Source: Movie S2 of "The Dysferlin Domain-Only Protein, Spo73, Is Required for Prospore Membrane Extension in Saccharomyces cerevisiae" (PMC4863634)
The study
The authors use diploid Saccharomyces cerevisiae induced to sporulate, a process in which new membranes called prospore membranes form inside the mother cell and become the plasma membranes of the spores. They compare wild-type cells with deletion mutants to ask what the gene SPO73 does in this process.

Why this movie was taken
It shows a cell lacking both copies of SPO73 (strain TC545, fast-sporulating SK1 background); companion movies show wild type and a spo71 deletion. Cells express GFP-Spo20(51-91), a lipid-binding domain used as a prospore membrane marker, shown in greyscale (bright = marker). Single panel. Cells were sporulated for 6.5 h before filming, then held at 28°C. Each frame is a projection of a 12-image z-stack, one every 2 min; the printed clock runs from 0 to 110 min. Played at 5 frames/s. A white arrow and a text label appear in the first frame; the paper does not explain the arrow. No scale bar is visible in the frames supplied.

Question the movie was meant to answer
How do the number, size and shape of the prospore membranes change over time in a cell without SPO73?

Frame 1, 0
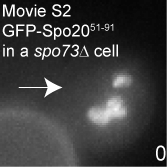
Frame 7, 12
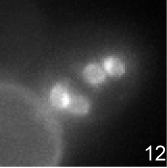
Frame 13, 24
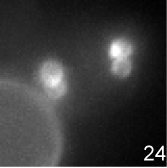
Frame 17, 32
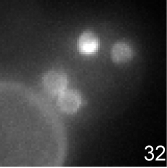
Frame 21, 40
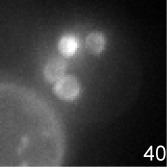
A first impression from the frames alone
A brief early change from elongated or pointed membranes to smooth round sacs, which the notes' 'no abrupt change' may have missed. Seen: at 6-8 min the solitary membrane is a clear oval, the member of the lobed group nearest the neighbour has a pointed end and another is wedge-shaped. By 12-14 min the solitary and middle membranes are nearly round and the other two are smoother, without obvious growth. Established: wild-type membranes elongate and then round abruptly, a change linked to closure. Inference: these sacs may go through a miniature version of elongation and rounding more than an hour before the wild-type cell does. This would mean extension is cut off by an early shape relaxation, for example weak rim or membrane-nucleus attachment, rather than simply starved of lipid. Early closure is possible but is disfavoured by reports on spo71 deletion. Tilt of an oval toward the viewer is the main alternative.

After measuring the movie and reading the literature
Young spore membranes round up, mutant or normal
In the filmed mutant yeast cell one of four young spore membranes clearly changes from a long oval to a near-round sac within about 8 minutes, but three of four young membranes in the normal cell also go from oval to round at this early stage, so the change is not evidence of a mutant-specific early collapse.

What cannot be tested comes first: there are no z-stacks and no rim marker, so 3D shape and closure are open. The one decisive test available, absence in wild type, came out against the reading.

Prospore membranes start as small patches on the spindle poles, become small round sacs, stretch into tubes around the dividing nuclei and finally round up as spheres. Cells without SPO73 never make tubes. The first reader proposed that, at 6-14 min, the mutant sacs pass through a miniature elongation and rounding, so that extension is cut short by early shape relaxation.

The shape change is clear in 1 of 4 sacs in this one cell. The solitary membrane reaches a length/width ratio of 1.84 at 8 min and falls to 1.05 at 16 min while its outline area stays about flat; a second segmentation agrees. The middle sac is already round at 6-8 min and does not change. The left sac rounds while growing. The wedge smooths by eye, but its fit fails through overlap.

In wild-type S1, 3 of 4 sacs also go from oval to round early: 1.75 to 1.11 and 1.56 to 1.16, and 1.78 to 1.10. The first two are smaller when oval than the mutant sac; the third matches it in size, though a bright bump contributes to its oval. The fourth shows no clear trend. The movies do not start at an identical stage, but the step is shared, and the paper says mutant membranes become small and round as in wild type. Its FIG 1C skips these minutes.

Other cells do not rescue the idea. In spo71 deletion S3, 1 of 4 sacs goes from 1.45 to near round, but it more than doubles in area, and a sister stays oval. In the second spo73 deletion cell, S5, two sacs fall from about 1.4-1.6 to 1.1-1.2 by 18 min and then fluctuate, with overlap making this inconclusive.

Simple tilt does not explain the solitary sac fully, because it widens from 15.7 to about 20 px, yet its axis swings and it reads oval again at 18-24 min. Early closure is untested here and disfavoured: the rim marker persists more often in spo73 deletion, and a review says spo71 deletion cells do not close early.

I commit to ordinary early rounding plus projection effects, about 80%. A mutant-specific failed extension is about 10% and would need z-stacks of many size-matched cells with a rim marker.

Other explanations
(1) Pure tilt as the whole cause, about 10%. For: axis swing, brightening (fit amplitude 66 to 119, 8-14 min), oval shape returning. Against: tilting a rod keeps its short axis, yet it widens 15.7 to about 20 px; a turning disc would keep its long axis, yet that shrinks. Tilt plus growth remains open.
(2) Mutant-specific aborted extension then relaxation (first reader), about 10%. For: S2 solitary sac at 1.72-1.84; S3 middle sac 1.45 at 14 min, then 1.01-1.19 from 18 min. Against: 3 of 4 wild-type sacs round early, one size-matched; S2 middle sac does not change; S3 right sac stays oval (1.15-1.35, 20-34 min); S3 middle sac grows 373 to about 900 px2; S5 gives no stable rounding.
(3) Early closure, under 5%; untested in S2. Against: Don1 still concentrated on 30% of spo73 deletion and 4% of wild-type membranes after meiosis; a review says spo71 deletion cells do not close prematurely.
(4) Pull or release by dividing nuclei: sacs separate into two pairs around 8-16 min. Cannot tell; no nuclear marker in S2.

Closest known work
Nearest: PMC4863634 (source, opened): the small round stage is normal in wild type and in spo73 deletion. What is left is only the description of one sac's passing oval.
PMC4659569 (passages opened): spo73 needed for elongation; elongated membranes 'not typically seen' in spo71 and spo73 deletions; no early shape series in passages read.
PMC10890087 (passages opened): review; spo71 deletion cells elongate in a timely manner, do not close prematurely, end as smaller round membranes. Differs: spo71, not the first minutes in spo73 deletion.
PMC12967522 (passages opened): roundness over time; wild type starts as sphere-like dots and slightly elongated horseshoes, then extends; its mutant is gip1 deletion.
PMC8372973 (passages opened): Vps13 adaptor mutants; no early rounding in passages read.

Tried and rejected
Tests the mutant-specific claim needs: (a) absence in wild type: run, came out against it; (b) repeat in a second spo73 deletion cell: run on 2 sacs of S5, inconclusive - 1.42 and 1.59 at 8 min, 1.16 and 1.06 at 18 min, then swinging 1.10-1.65 to 34 min, with the fits confounded by touching sacs; (c) 3D shape and area, rim or closure: cannot be run, no z-stacks or rim marker.
My first-draft statement that all size-matched wild-type sacs are 1.11-1.25 was wrong: it omitted sac A (1.78 at 393 px2) and the watershed values for sac C (1.46 at 482 px2).
Rejected: four-ellipse joint fit; wild-type late tube and final rounding fits, which hit the size limit or the wrong object, so those stages are seen by eye only. The late isolated S2 sac reads 1.08-1.31, so values up to about 1.3 are within the range of a near-round sac. Summed signal of the solitary sac rises 46.7k to 57.6k between 8 and 10 min and is 63-66k at 26-30 min, but peaks reach 249-255 there, so it was not used to prove membrane addition.

